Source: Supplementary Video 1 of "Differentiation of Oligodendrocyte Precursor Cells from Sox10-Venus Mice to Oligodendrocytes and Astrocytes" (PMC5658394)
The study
The authors use transgenic mice that make the fluorescent protein Venus under the Sox10 promoter. In the central nervous system, Sox10 is known to be active in oligodendrocyte precursor cells (OPCs) and oligodendrocytes. Strongly Venus-positive cells are sorted by flow cytometry from the brains of newborn mice (postnatal day 0-2), cultured, and characterised.

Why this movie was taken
To follow living sorted cells under conditions meant to induce oligodendrocyte differentiation. Cells spent 1 day in proliferation medium (0.5% serum), then were switched to serum-free differentiation medium and filmed. Single panel; green is Venus, which reports Sox10 promoter activity and shows the cell's shape; no other marker is shown. Images are from Z-stacks taken with a 10x objective at 37 °C every 20 min for 50 h (151 frames; how the stacks were combined is not stated). The clock at bottom left (T) reads hours:minutes:seconds; W=535 is probably the emission wavelength in nm. Scale bar 50 µm.

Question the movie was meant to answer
How do the shape and behaviour of Venus-positive cells change, if at all, over time in differentiation medium?

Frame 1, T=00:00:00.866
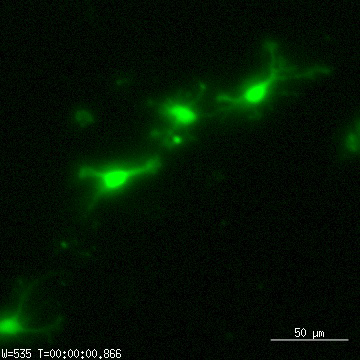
These are Sox10-expressing cells of the oligodendrocyte lineage, sorted from newborn mouse brain and now largely cut off from the axons and mitogens that normally guide them. Sox10 is a transcription factor active in precursors and oligodendrocytes alike, so Venus marks lineage membership and fills the cytoplasm, but cannot by itself tell stage. In other cultures, OPCs are bipolar or sparsely branched, motile and dividing. When mitogens fall away, they typically leave the cell cycle, multiply their branches and, lacking axons to wrap, spread flat myelin-like membrane. The serum withdrawal here probes whether these cells follow that course, or instead keep migrating, divide, die or take another form.

At the start, the cells look precursor-like. Four bright cells have compact somata roughly 10–15 µm across and only a few main processes, some reaching 30–50 µm. One is nearly bipolar, its two main arms ending in broadened tips that are probably growth-cone-like and exploring the substrate; its neighbour nearest the top already branches, while the cell between them has only short, faint extensions. No cell shows a dense arbor or membrane sheet, although very thin processes could be too dim to see. The weak round bodies and specks may be low-expressing cells, out-of-focus cells or remnants of dead ones.

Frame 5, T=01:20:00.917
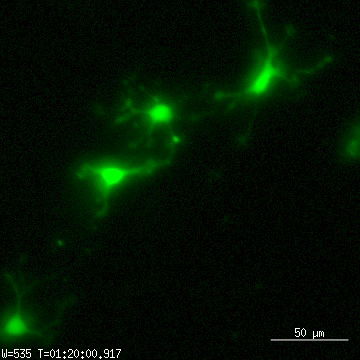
The cells are still behaving like motile, exploring precursors, remodelling their processes from one 20-min frame to the next rather than settling into a fixed arbor. The middle cell first thickens a leading process away from its branched neighbour, then its soma follows by about 14 µm in 80 min. It then rounds, and several thin branches fan out from the leading side. This extend-then-follow sequence suggests that actin-driven protrusion and adhesion set the direction before actomyosin and microtubules pull the nucleus along, as in other migrating neural precursors.

The branched cell's bulb-tipped process advances nearly 30 µm while its soma elongates and shifts toward it, and a new thin process grows out on the opposite side. The formerly near-bipolar cell barely moves, but strengthens a third process and extends one arm to the bright speck near the middle cell; contact cannot be resolved.

More branches could be early differentiation, but reversible exploration fits equally well. No cell divides, and none forms a membrane sheet.

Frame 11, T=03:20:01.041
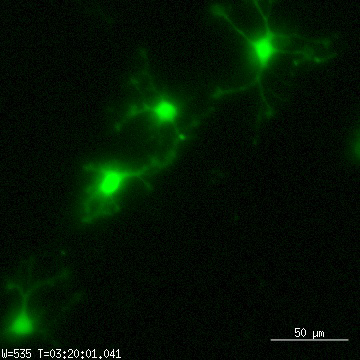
The cells are becoming more branched, but they still move, so arbor growth and migration are running together. The branched cell moves its soma about 19 µm toward its leading process in 2 h, rounding up as it arrives, while new long processes extend ahead and to the side. Its bulb-tipped rear process hardly moves at its tip, so the departing soma draws the two trailing processes onto a shared stem. That tip is probably held by adhesions.

The middle cell has stalled, its soma shifting only about 4 µm. It sends one process down to the neighbouring cell's arm and another toward the branched cell, then loses or thins both within about an hour, while branches on its far side lengthen. These look like transient probes, though contact is unresolved.

The formerly near-bipolar cell replaces its third process with a looping cluster of short branches. The lowest cell's main process, already forked at 1:20, opens into two longer arms. The cluster could be early membrane spreading, but overlapping branches explain it as well. No cell divides.

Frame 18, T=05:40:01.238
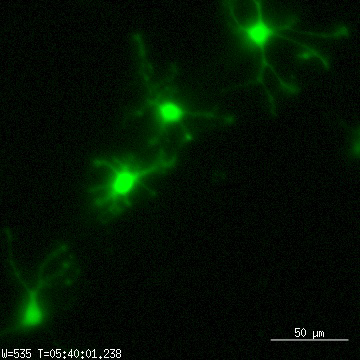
The cells are pruning as well as growing: each sends out several branches, keeps some and withdraws others. The middle cell shows it best. It fans branches toward the branched cell, one reaching about 30 µm within 40 min, then keeps mainly that one, probably because microtubules and adhesion stabilise it, while a long process persists on the far side.

Migration continues but in bursts. The branched cell's soma covers most of its 11 µm move in the first 80 min, then stalls; its rear process loses its bulb and thins, so the tip's anchorage has probably weakened. The lowest cell tapers and moves about 10 µm into its lengthening fork.

The formerly near-bipolar cell moves about 8 µm toward its shortening arm and becomes multipolar. Its looping cluster resolves into short separate branches, which argues against early membrane. The bright speck, earlier treated as separate, moves with the middle cell and is probably the tip of its process. No cell divides.

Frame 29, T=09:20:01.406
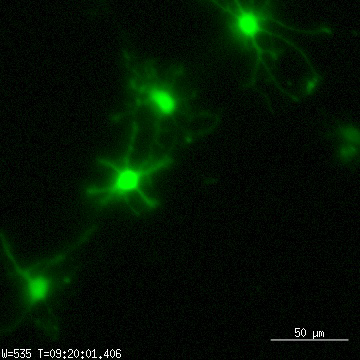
The cells are starting to diverge: one settles into a many-armed form while its neighbours still remodel and move. The formerly near-bipolar cell shifts only about 3 µm, swaps its crowded short branches for several thicker, straighter arms, and sends a new one toward the middle cell. That arm gains roughly 18 µm in 40 min, then slows near the neighbour; contact cannot be resolved.

The middle cell turns its long processes into fine, tangled branches, then after 8 h its soma elongates and moves about 8 µm into the far-side tangle. The branch I called stabilised was lost within 40 min, and the bright speck stays behind, so its link to this cell is uncertain.

The lowest cell's soma advances about 17 µm up its stem, fastest around 7–8 h, rounds at the fork, and grows processes behind it.

Branching thus fits early differentiation, without visible sheets. A dim body at the field edge now looks two-lobed; division, overlap or blebbing could explain this.

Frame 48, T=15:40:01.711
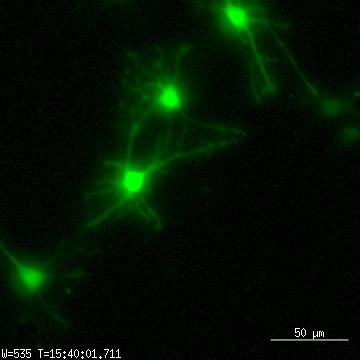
The cells are shifting from travelling toward building arbors, though not equally. The formerly near-bipolar cell, its soma moved only about 4 µm, extends its longest arm from roughly 30 to 75 µm. By 11–12 h that arm meets a looped process of the middle cell, and their shared apex then moves outward about 19 µm. Growing along the neighbour's process and adhering to it would explain this, though overlap remains possible. The arm up to the middle cell persists for all 6 h, unlike earlier probes, so it is probably microtubule-supported.

The middle cell keeps a fine, still-changing tangle. Around 10 h a process joins it to the bright speck, restoring that link.

The branched cell shifts about 9 µm, mostly before 12 h. Its curved processes give way to straighter ones, probably under tension between soma and anchored tips.

The two dim lobes separate to about 22 µm, the upper moving late toward the branched cell's process: probably two cells, though an earlier division cannot be excluded. No membrane sheets appear.

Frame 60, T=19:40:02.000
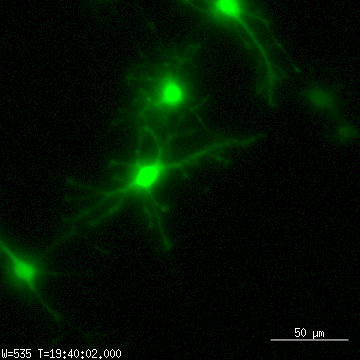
The cells are diverging further: one builds branches upon branches while another simplifies and creeps forward. The formerly near-bipolar cell moves its soma about 9 µm toward its longest arm, whose tip gains roughly 12 µm, while a shared trunk with many side branches forms behind it. Sprouting and the departing soma drawing branches together could both contribute.

I called its arm toward the middle cell persistent, but that arm detaches by about 16:20 and withdraws over the next two hours, so even long-lived processes remain provisional. The middle cell's looped process now meets the longest arm well behind its tip; zippering by adhesion or partial retraction would explain this.

The middle cell stays nearly in place with fine branches around it. The lowest cell advances about 7 µm and becomes dominated by its leading and trailing processes; it keeps a thin side process, and its upper one meets the multipolar cell's nearest branch from about 18 h. The branched cell moves about 8 µm, mostly late, yet its main process bows, weakening my tension reading. Arbor growth fits early differentiation, but I see no membrane sheets or division.

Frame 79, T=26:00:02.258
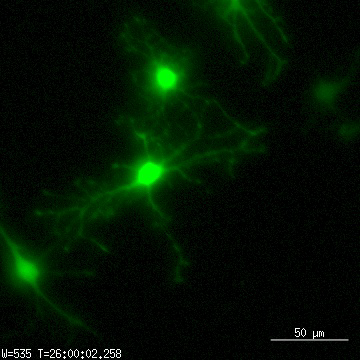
The cells keep diverging: the multipolar cell holds its soma almost still (about 2 µm) while elaborating its arbor, whereas the middle cell combines fine branching with renewed movement. The multipolar cell lengthens its downward process by roughly 20 µm, mostly in the first 3 h, forks its longest arm and adds fine branches to the opposite trunk. A stationary soma with higher-order branching fits early differentiation better than exploratory migration.

The middle cell moves about 11 µm away from this neighbour, toward a lacy tuft it has built ahead. Its process toward the longest arm fades or withdraws around 22–24 h, then reappears and reaches the arm farther out by 25 h. The tuft could be crowded filopodia or early membrane, but no sheet is resolved.

The upper dim body is a living cell: at 24:20–25:00 it extends a curved process about 55 µm to the tip of the longest arm, then loses it by 25:40. The lowest cell lengthens its trailing process by about 25 µm and keeps a straight side process of about 35 µm. Its link to the multipolar cell's trunk breaks near 25:40. Such meetings therefore remain provisional, and adhesion is unproven. The branched cell's soma leaves the field. No division is visible.

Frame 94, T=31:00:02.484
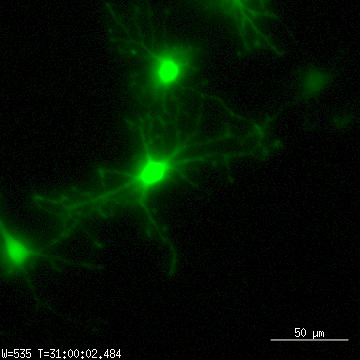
The multipolar cell is consolidating its arbor, keeping a few main trunks while fine side branches turn over. Its soma shifts only about 3 µm. The fan-like branches on its trunk toward the lowest cell resolve by 28-29 h into one straighter shaft with many short twigs, probably as microtubules reinforce the shaft and actin drives the twigs. Several fine branches also now rise toward the middle cell.

The middle cell moves about 5 µm, and its lacy tuft opens into separate thin processes, some nearly 60 µm long. This argues against my early-membrane alternative.

The lowest cell still migrates: its soma advances about 14 µm along its leading process, roughly half in the last hour, while its trailing process thins. Its side process persists, and its broken link to the multipolar cell's trunk is back by about 28:20 and lasts, so the two cells repeatedly meet at this place. Contact or overlap cannot be distinguished.

The upper dim cell moves about 10 µm and again reaches faint processes toward the neighbouring arbors. No division or sheet is visible.

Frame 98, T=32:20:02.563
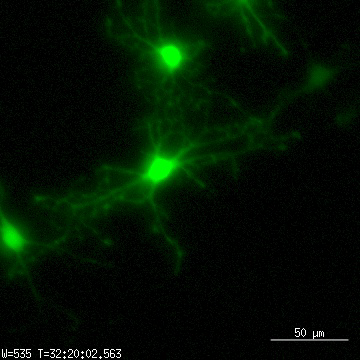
The cells continue to divide into migratory and settled forms. The middle cell moves its soma about 9 µm away from the multipolar cell at a nearly even pace, with several long, fine processes extending ahead. Its elaborate branching therefore has not ended migration. The process reaching back to the multipolar cell's longest arm persists as the soma departs, so it is probably lengthening or being stretched while its end is held.

The lowest cell also advances about 10 µm along its leading process, with its biggest step just before 32 h. Its long side process thins, but the branch to its neighbour's trunk remains.

The multipolar cell's soma and processes shift sideways together with the branched cell's processes by about 3–5 µm, so this is field drift rather than migration. Measured from its soma, its longest arm gains roughly 7 µm, mostly in the last 40 min, while its finer branches turn over. The upper dim cell strengthens a process into this arm's outer branches, where the middle cell's process also arrives; adhesion and overlap remain indistinguishable. No membrane sheet or division appears.

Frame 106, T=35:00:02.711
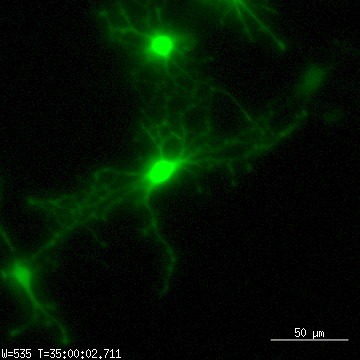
The least-branched, migratory cell has probably divided, the first likely division here. This lowest cell slips almost out of the field by 33:40. At 34:00 two similar, rounded, bright bodies sit pressed together where its processes had met, as daughters just after cytokinesis would. By 34:20 one has already spread, dimming as it thins, with long processes toward the neighbour's trunk, away below, and out to the field edge, where its presumed sister probably lies; by 35:00 its leading process forks. Cleavage was not seen, and the pair appears about 20 µm from the cell's last position. In the study's other recording, though, a cell jumps about 18 µm along its process as it rounds, splits into such a pressed pair and regrows processes within the hour, so division fits better than the arrival of two cells. If so, serum withdrawal has not made every cell exit the cell cycle by this time.

The multipolar cell instead keeps its soma fixed and builds: its downward process gains about 17 µm and its longest arm about 15 µm, curving toward the dim cell, both mostly by 33:20. Fine branches toward the middle cell form an open mesh, not a sheet. The middle cell moves about 9 µm, then slows.

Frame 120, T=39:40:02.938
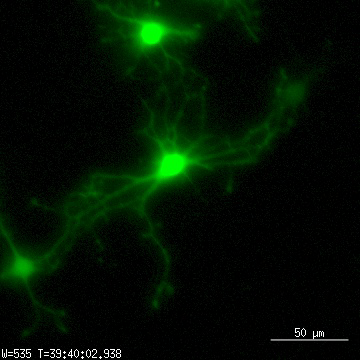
The multipolar cell moves again without giving up its arbor, its soma advancing about 8 µm toward its longest arm. Its downward process gains about 7 µm and forks at the tip, while its base is drawn onto a longer stem, as expected if the soma pulls away from anchored branches. That weakens my reading of it as a cell with a fixed soma. The outer part of the longest arm changes from a thick shaft into looped, thinner strands after about 36 h, while the dim cell moves steadily about 15 µm toward it. Adhesion or mutual tension could drive this approach, but contact is unresolved.

The middle cell withdraws its long process from that arm over about 2-3 h from 36 h, and its soma moves about 10 µm away, faster late, so that link was provisional too.

The presumed daughter advances briefly, then reverses about 10 µm by 37:20, thinning its leading process before it forks again. This looks like exploration; no further division or membrane sheet appears.

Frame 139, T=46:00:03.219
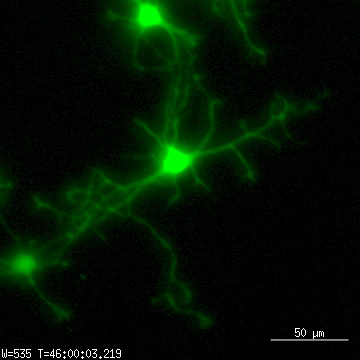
The multipolar cell is again consolidating its arbor, while the dim cell on its longest arm probably dies. Still spread along the arm at 41:20, the dim cell contracts and brightens at 41:40, forms a two-lobed body at 42:00 and is gone by 42:20, leaving only a thin process past its former place. Its total Venus signal barely changes while it brightens, so the cell is condensing rather than making more reporter; most of that signal then disappears within 20 min. Condensation, lobing and abrupt loss fit apoptosis better than migration or a focus change, though the two lobes could also be a division followed by detachment, and no death marker is shown.

The looped strands of the longest arm then condense into one shaft with distinct side branches by 44:00. Part of the looped network may have been the lost cell's own; microtubule bundling or retraction of spare strands could make the shaft.

The downward process gains about 30 µm, while its base merges with the trunk toward the presumed daughter, perhaps by zippering. The mesh toward the middle cell aligns into near-parallel strands as that cell moves about 12 µm away, consistent with tension. The presumed daughter stays put, thinning and then rebuilding its lower process. No membrane sheet appears.

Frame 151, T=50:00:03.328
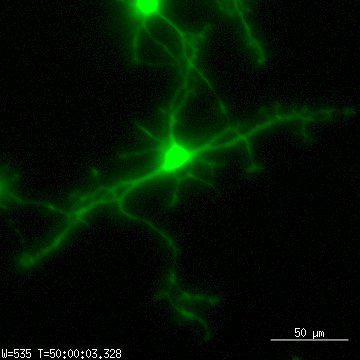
The presumed daughter probably dies, while the multipolar cell survives and consolidates its arbor. The daughter still has processes at 46:40, but by 47:20 it contracts and brightens and its lower process is beaded. By 47:40 it is a smooth ball, soon beside a small fragment; between 48:40 and 49:00 most of its Venus signal vanishes at once, leaving a pale round body of similar size in place. Death fits best: either the membrane ruptured and the soluble Venus leaked out of a remaining ghost, or the ball detached. Beading and abrupt loss argue against mitotic rounding, but no death marker is shown. Elsewhere about half of OPCs cultured from young optic nerve died within 2–3 days (PMC8335399), so poor trophic support could contribute.

Meanwhile the multipolar cell's mesh toward it condenses into a shaft ending at this pale body, which shrinks, and a side branch extends to the field edge where another dim Venus-positive structure enters. Its longest arm straightens, gaining about 15 µm, mostly in the last 40 min.

The middle cell withdraws another 6–7 µm, partly out of the field, and strands between the two converge and straighten, supporting tension. After 50 h, this survivor has the branched form of an early-differentiating oligodendrocyte, but no membrane sheet; maturation remains unproven.

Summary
These Sox10-lineage cells repeatedly extend branches, retain some and withdraw others. Probably actin drives exploration, while microtubules and adhesion stabilise surviving branches and traction moves the soma. Venus fills the cells but cannot reveal stage.

At 0 h they have compact somata and few processes up to about 50 µm long. By 5:40 they are more branched but still moving in bursts, and from about 9 h they diverge. The near-bipolar cell becomes multipolar. Its longest arm reaches about 75 µm by 15:40, and side branches multiply by 26 h. From about 40 h its loose strands consolidate into shafts; by 50 h three arms reach roughly 120 µm from its soma. The middle cell branches finely yet keeps moving, ending about 75 µm from its start. The lowest cell stays sparsely branched and mobile, and probably divides near 34:00. Two cells probably die: a dim cell on the longest arm condenses, becomes two-lobed and vanishes between 41:40 and 42:20, and a presumed daughter rounds and loses its Venus between 47:20 and 49:00. No membrane sheet appears.

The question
The movie answers partly. Shape clearly changes: simple, short-armed cells at 0 h become multipolar by 5:40, and the best-followed one carries long, higher-order branches at 26 h, 35 h and 50 h. Behaviour changes less uniformly. This cell spends long periods nearly still while building its arbor but moves again around 35–40 h; the middle cell keeps moving, another probably divides, and two cells probably die. The branching fits early oligodendrocyte differentiation. Without a stage marker, myelin protein or membrane sheet, maturation is unproven. Only a few cells are followed, without a proliferation-medium control, so the medium's effect cannot be separated from time in culture. The study's other recording shows Venus-positive cells dividing, but its medium is not stated in what I could read.

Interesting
1. The multipolar cell turns loose strands into straight shafts (42:20–50:00), first on the longest arm after a cell touching it is lost, and later on the trunk toward the second dying cell. Zippering, microtubule bundling, selective retraction or removal of the lost cell's own processes could produce this. The change is clear; the mechanism is a guess. Imaging membrane, microtubule and actin reporters in two differently labelled cells, with brief nocodazole treatment, would test it.

2. Cells move while keeping large arbors: the multipolar cell ends about 40 µm from its start, a few micrometres of it perhaps field drift. Motility and branching may therefore overlap rather than switch. I am fairly confident, especially for the middle cell. Nuclear tracking against fixed beads, with myosin II inhibition and later O4 or MBP staining, would relate motility to stage.

3. A sparsely branched cell probably divides near 34:00, and a presumed daughter probably dies about 13–15 h later, after the dim cell near 42 h. In other OPC cultures without thyroid hormone, death rates rise with each generation (PMC1481529), so recently divided cells here may be vulnerable without trophic support. Confidence is fairly high that both cells are lost, moderate for death, and moderate for division because the sequence matches divisions in the study's other recording; the dim cell's two lobes could also be a division. A histone reporter, a cell-cycle reporter, caspase and membrane-permeability dyes, and survival-factor rescue across many cells would test this.

